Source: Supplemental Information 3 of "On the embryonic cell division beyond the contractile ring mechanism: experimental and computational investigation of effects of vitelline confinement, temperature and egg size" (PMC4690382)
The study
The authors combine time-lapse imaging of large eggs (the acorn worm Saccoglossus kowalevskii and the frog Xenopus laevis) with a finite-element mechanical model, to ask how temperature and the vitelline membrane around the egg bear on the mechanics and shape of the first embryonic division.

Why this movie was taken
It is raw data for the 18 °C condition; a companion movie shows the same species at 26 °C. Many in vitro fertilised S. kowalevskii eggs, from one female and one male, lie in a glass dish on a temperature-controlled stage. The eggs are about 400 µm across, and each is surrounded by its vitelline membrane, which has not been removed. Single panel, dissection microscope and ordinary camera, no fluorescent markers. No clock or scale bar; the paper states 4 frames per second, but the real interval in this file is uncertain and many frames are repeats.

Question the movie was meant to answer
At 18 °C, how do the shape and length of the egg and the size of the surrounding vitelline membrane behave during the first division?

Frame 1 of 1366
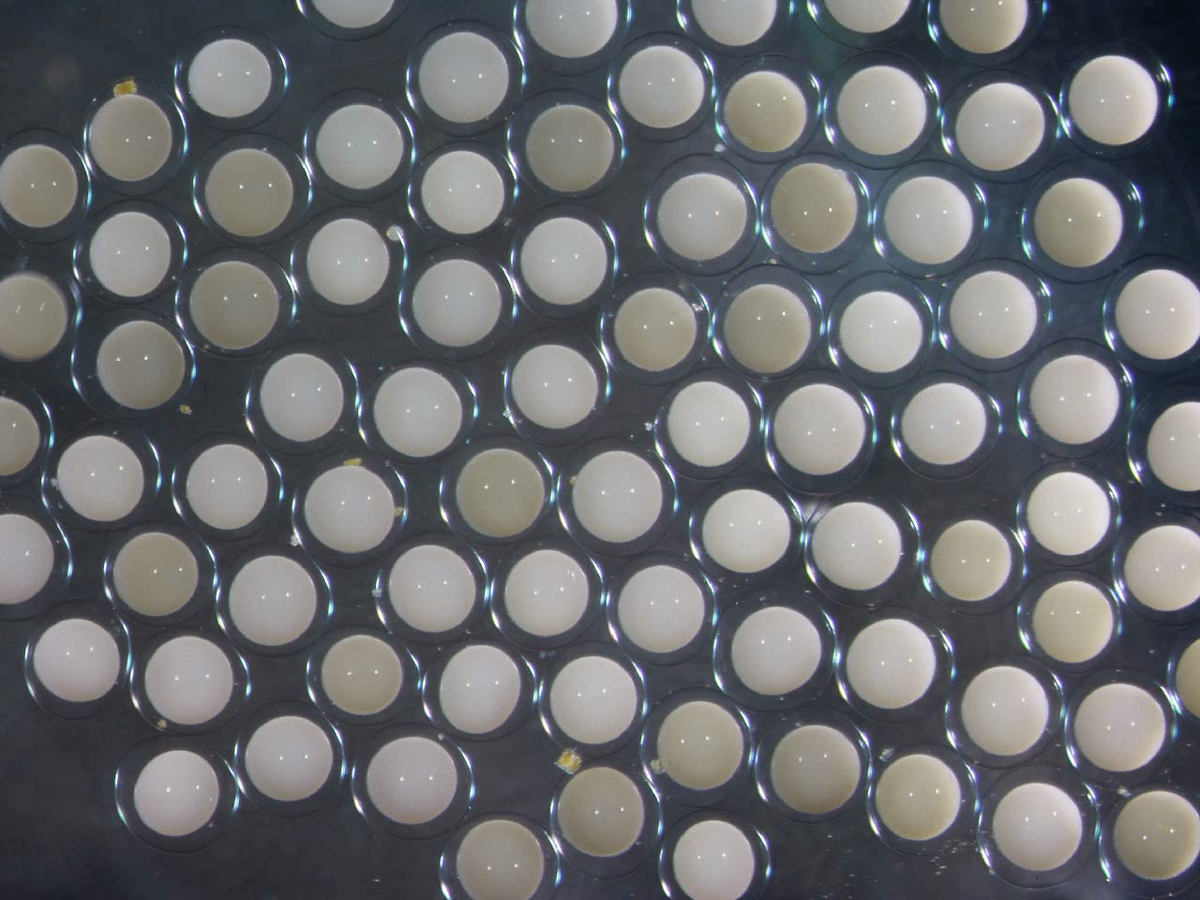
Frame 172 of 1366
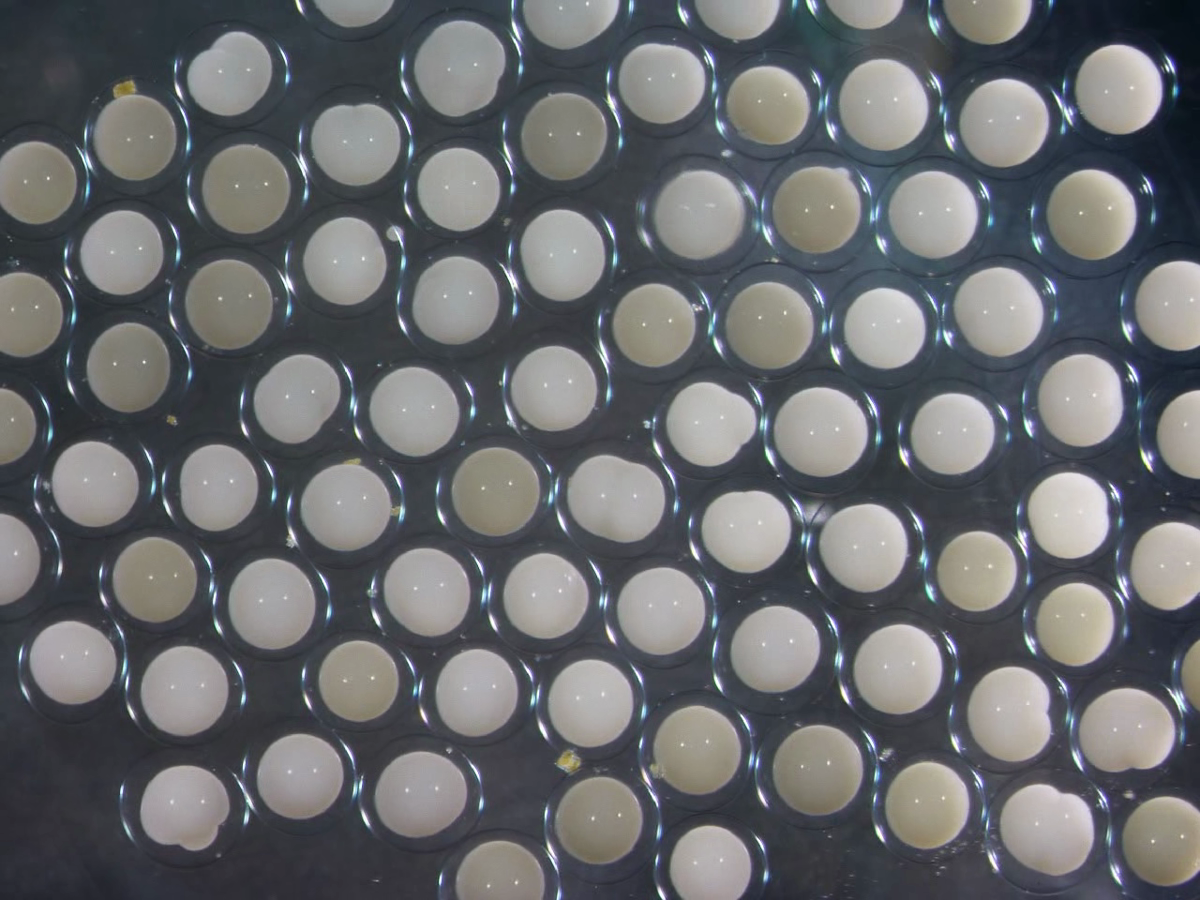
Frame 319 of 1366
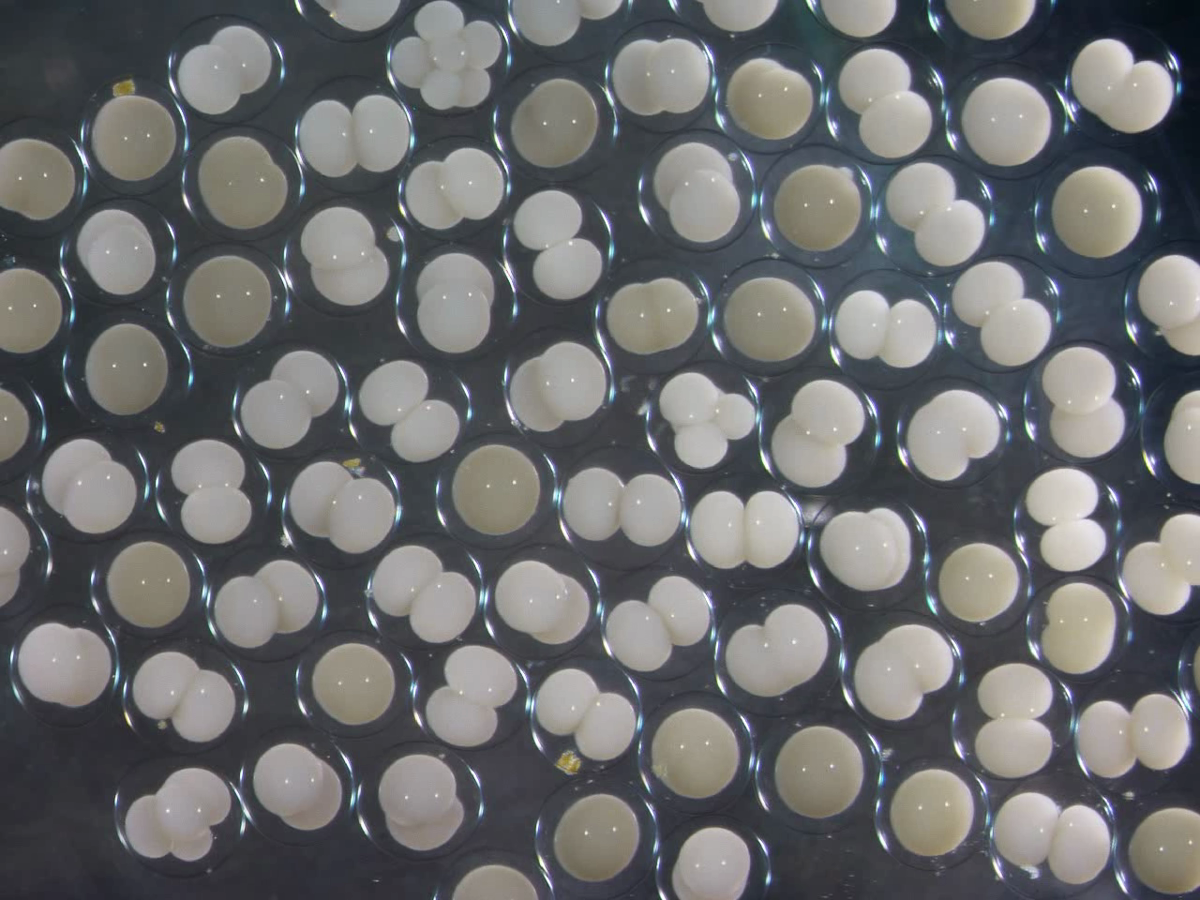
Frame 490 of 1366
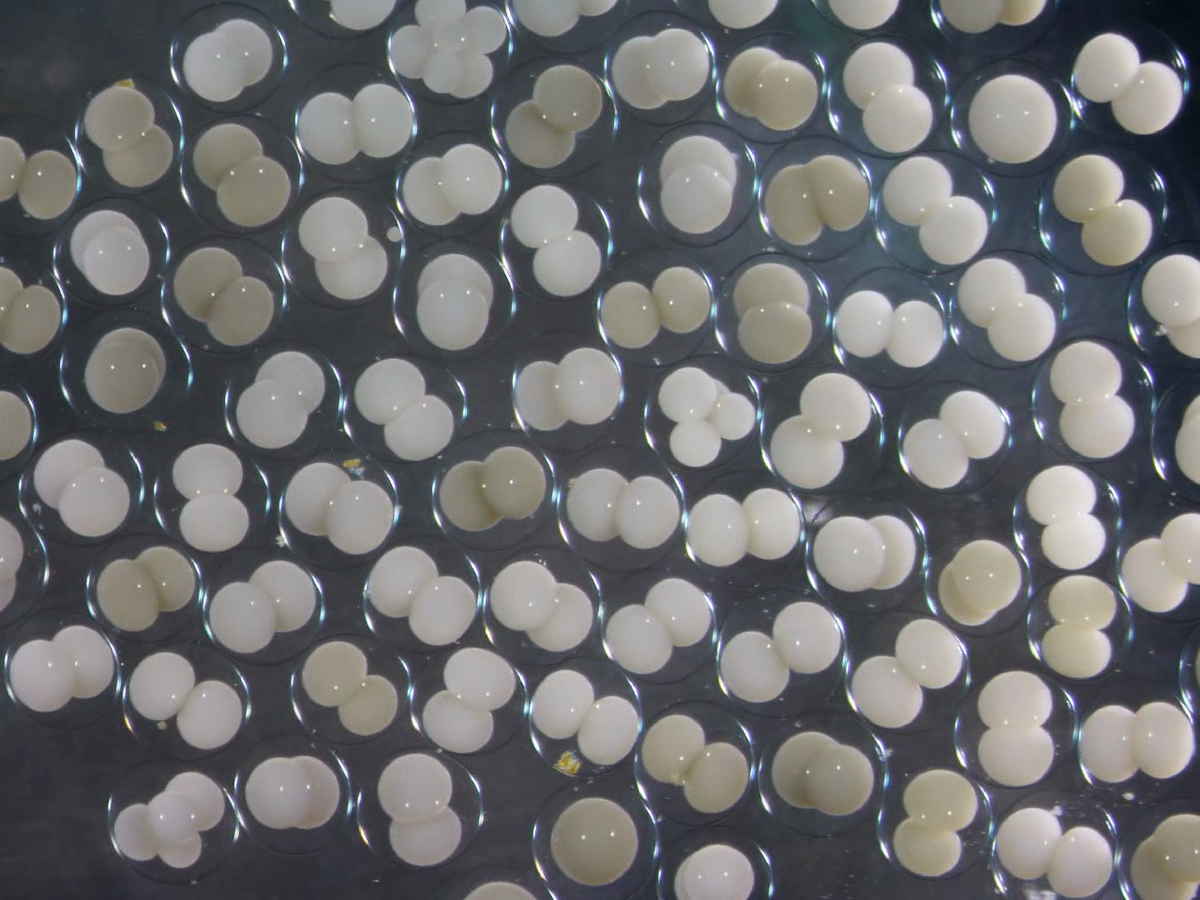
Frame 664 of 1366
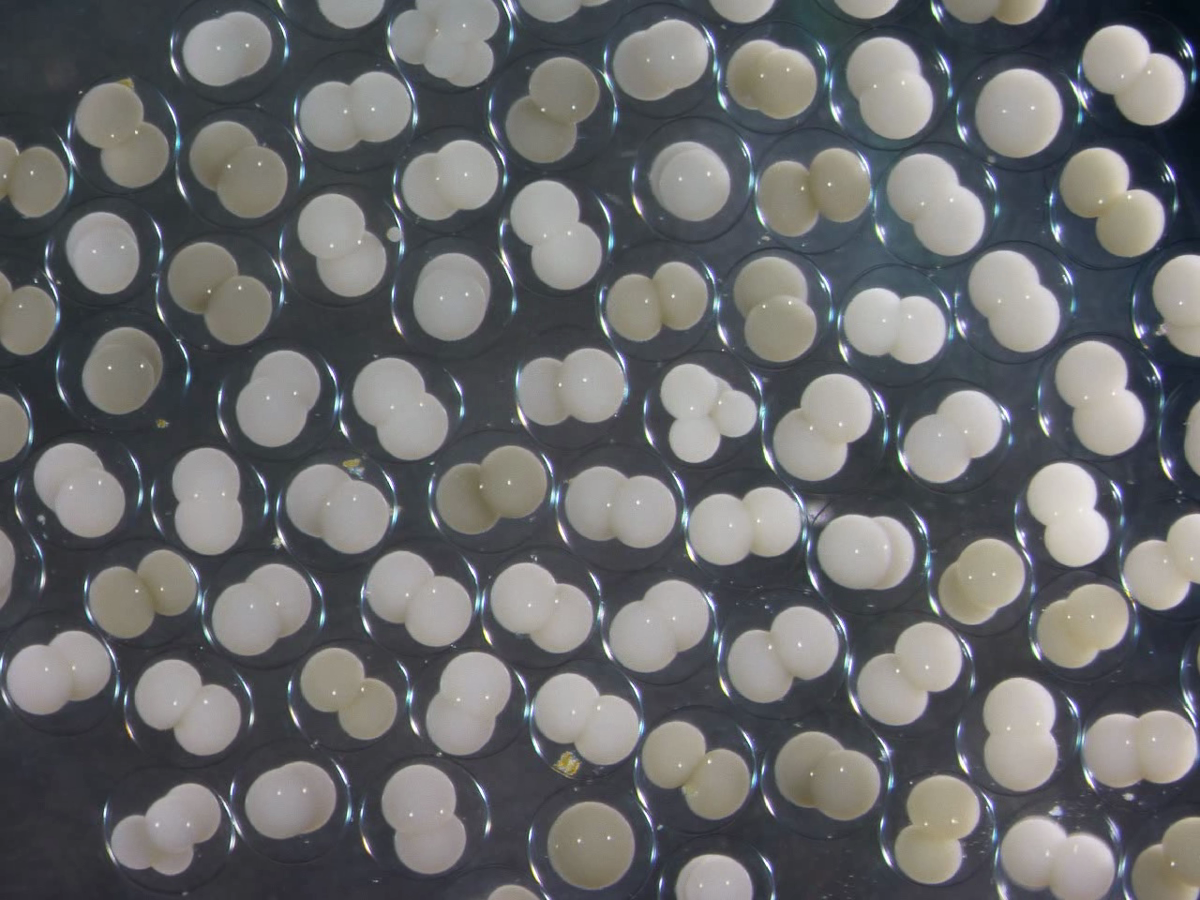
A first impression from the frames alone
The dull embryos' delay looks like a fixed offset set before first cleavage, not a slower cell cycle. Frames show: a bright pale embryo near the right edge notches at about 172 and its first sister furrows again at about 898. A pale one at lower right goes from about 157 to 937. The dull one near the right edge goes from about 313 to 1093, and a second dull one from about 410 to 1171. The intervals are roughly similar (about 720-790 frames), although the dull embryos start one to three hundred frames later. Inference: whatever makes an egg dull delays sperm entry, meiotic completion or first mitosis, and afterwards the cycle runs at about normal pace. With one female, one male and one dish, maternal egg state is a plausible source. Uneven frame repeats limit the comparison.

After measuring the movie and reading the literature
Dull acorn-worm eggs divide late and slightly slower
In one dish of acorn-worm embryos the eggs fall into two colour classes, and the scored dull eggs (16) began dividing later than 36 of 40 scored pale eggs and took about 7% longer on average to reach the second division, so the delay is not purely a one-off late start.

What cannot be tested comes first: the movie starts after fertilisation, so a slow clock from the start and a late start followed by a slightly slow cycle cannot be told apart.

The first reader said that dull eggs are late, and that after a fixed delay they cycle normally. The lateness is strongly confirmed. The delay does arise mostly before first cleavage. "Not a slower cycle" is not supported.

The 192 distinct images are evenly spaced, so frame counts compare fairly. Dullness is not a gradient: after lighting correction colour splits into 21 dull and 49 pale eggs with an empty gap, and it persists. The classes are equal in diameter and interspersed.

On shuffled grey strips, 16 dull embryos furrow 149 frames later than 40 pale (CI 123-174); 36 of the 40 pale precede every dull one, and 16 of 16 dull trail their pale neighbours. Within a class, colour does not predict onset.

The interval to second cleavage is 802 against 748 frames, 7% longer (CI 38-70), in 15 of 16 local comparisons. This is only about 1.3 scoring steps, so it is a shift of means. Automatic measures agree in sign, but several are borderline: p=0.055 before colour correction, one CI touching zero, a stretch of 1.13 with CI 1.00-1.26, and no slowing of ingression itself. Temperature drift is unlikely, since late pale embryos do not have longer intervals, though only four are that late.

A small slowdown can look like an offset. It would yield the whole initial lag if fertilisation to first cleavage lasts about 2.7 second cycles (1.8-4.3). One acorn worm has a ratio near 3; another has about 1.7, which would explain only some 60%. No S. kowalevskii value was found. I therefore favour a slower clock only narrowly (45%) over offset plus slower cycle (40%).

What the classes are is untested. The Methods say one female and one male, yet so clean a split could come from two females, two ovulations or two egg ages. The 26 C movie cannot show reflected colour; there, opaque and larger eggs elongate later, but by outline solidity the relation is not significant.

The paper normalises time in a few chosen cells, removing onset. Figures 4 and 8, which contain Sk data, were known only by caption. Ten searches found no match. Deciding test: colour-sorted eggs from known females, fertilised together, timing polar bodies and three cleavages.

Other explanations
1. Late start plus a somewhat slower cycle: about 40%. For: 149 of 203 frames of lag already exist at first cleavage; equal onset SDs (44, 46) resemble two synchronous cohorts; the S. karankawa ratio leaves a residual. Against: needs two causes. Needs fertilisation time.
2. Late start with an exactly normal cycle (first reader): about 10%. For: weak or borderline automatic intervals; the slowdown is small. Against: +54, CI 38-70; 15 of 16 local pairs; +68 automatic.
3. Temperature drift, lighting, frame repeats or segmentation: under 5%. Even cadence. Four late pale eggs (onset 313 or later) have intervals averaging 710, six early dull eggs (352 or earlier) 811; only n=4 and 6, and selecting late pale onsets biases their intervals short. Onset has a mild left-right trend (t=-2.3) but class effect t=11.6 with position and size included.
The identity of the classes is a separate question, untested: two females about 50%, two batches or ages or types from one female the rest. Against two females: Methods say single female and male, and no difference in diameter or envelope/cell ratio.

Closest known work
Nearest opened: PMC6011522, Schizocardium californicum, first cleavage 3 hpf, then about 1 h intervals. Same: enteropneust cleavage tempo. Differs: no egg classes. What is left as new: a colour-linked difference in onset and interval among S. kowalevskii eggs in one dish, 56 scored.
PMC10114407 (passages), S. karankawa: first cleavage begins 2 h, four cells 3 h 40 min; sperm-induced GVBD, fertility falls with oocyte age; no colour classes in the passages read.
PMC4081662 (passages), S. kowalevskii staging from 8 h; no first-cleavage time found.
PMC8666403 (passages), human sibling oocytes: activation advances pronuclei; no negative effect on cleavage timing; loose analogue.
PMC9652798 (opened; no match for colour, cleavage, delay).
PMC3035664 (search result only): Xenopus females lay metabolically different eggs.
PMC4690382 (source): same movie, no such analysis found.

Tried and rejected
A raw colour cut misclassified eggs near the field edges (including two pale right-edge eggs); replaced by a gradient-corrected cut. First tracking run gave no output, rewritten. Automatic second-furrow detection fails on tilted divisions, so eye scores are primary. Unscored: 5 of 21 dull and 9 of 49 pale (edge, multi-lobed, undivided, neighbours in the crop, weak or unseen furrow); one of each class never visibly divided. One unscored dull egg showed only a weak first furrow and divided plainly after about frame 1230; its omission could matter slightly. The first reader's examples: near-edge dull eggs here score 313/1128 and 391/1189, the pale near-edge egg 184/940; another pale edge egg was not scorable. Envelope/cell ratio does not mark the classes (1.34 against 1.39, p=0.28). Blinding was partial: the scorer had seen the colour movie, some dull strips have a brighter background, and each row shows both furrows.

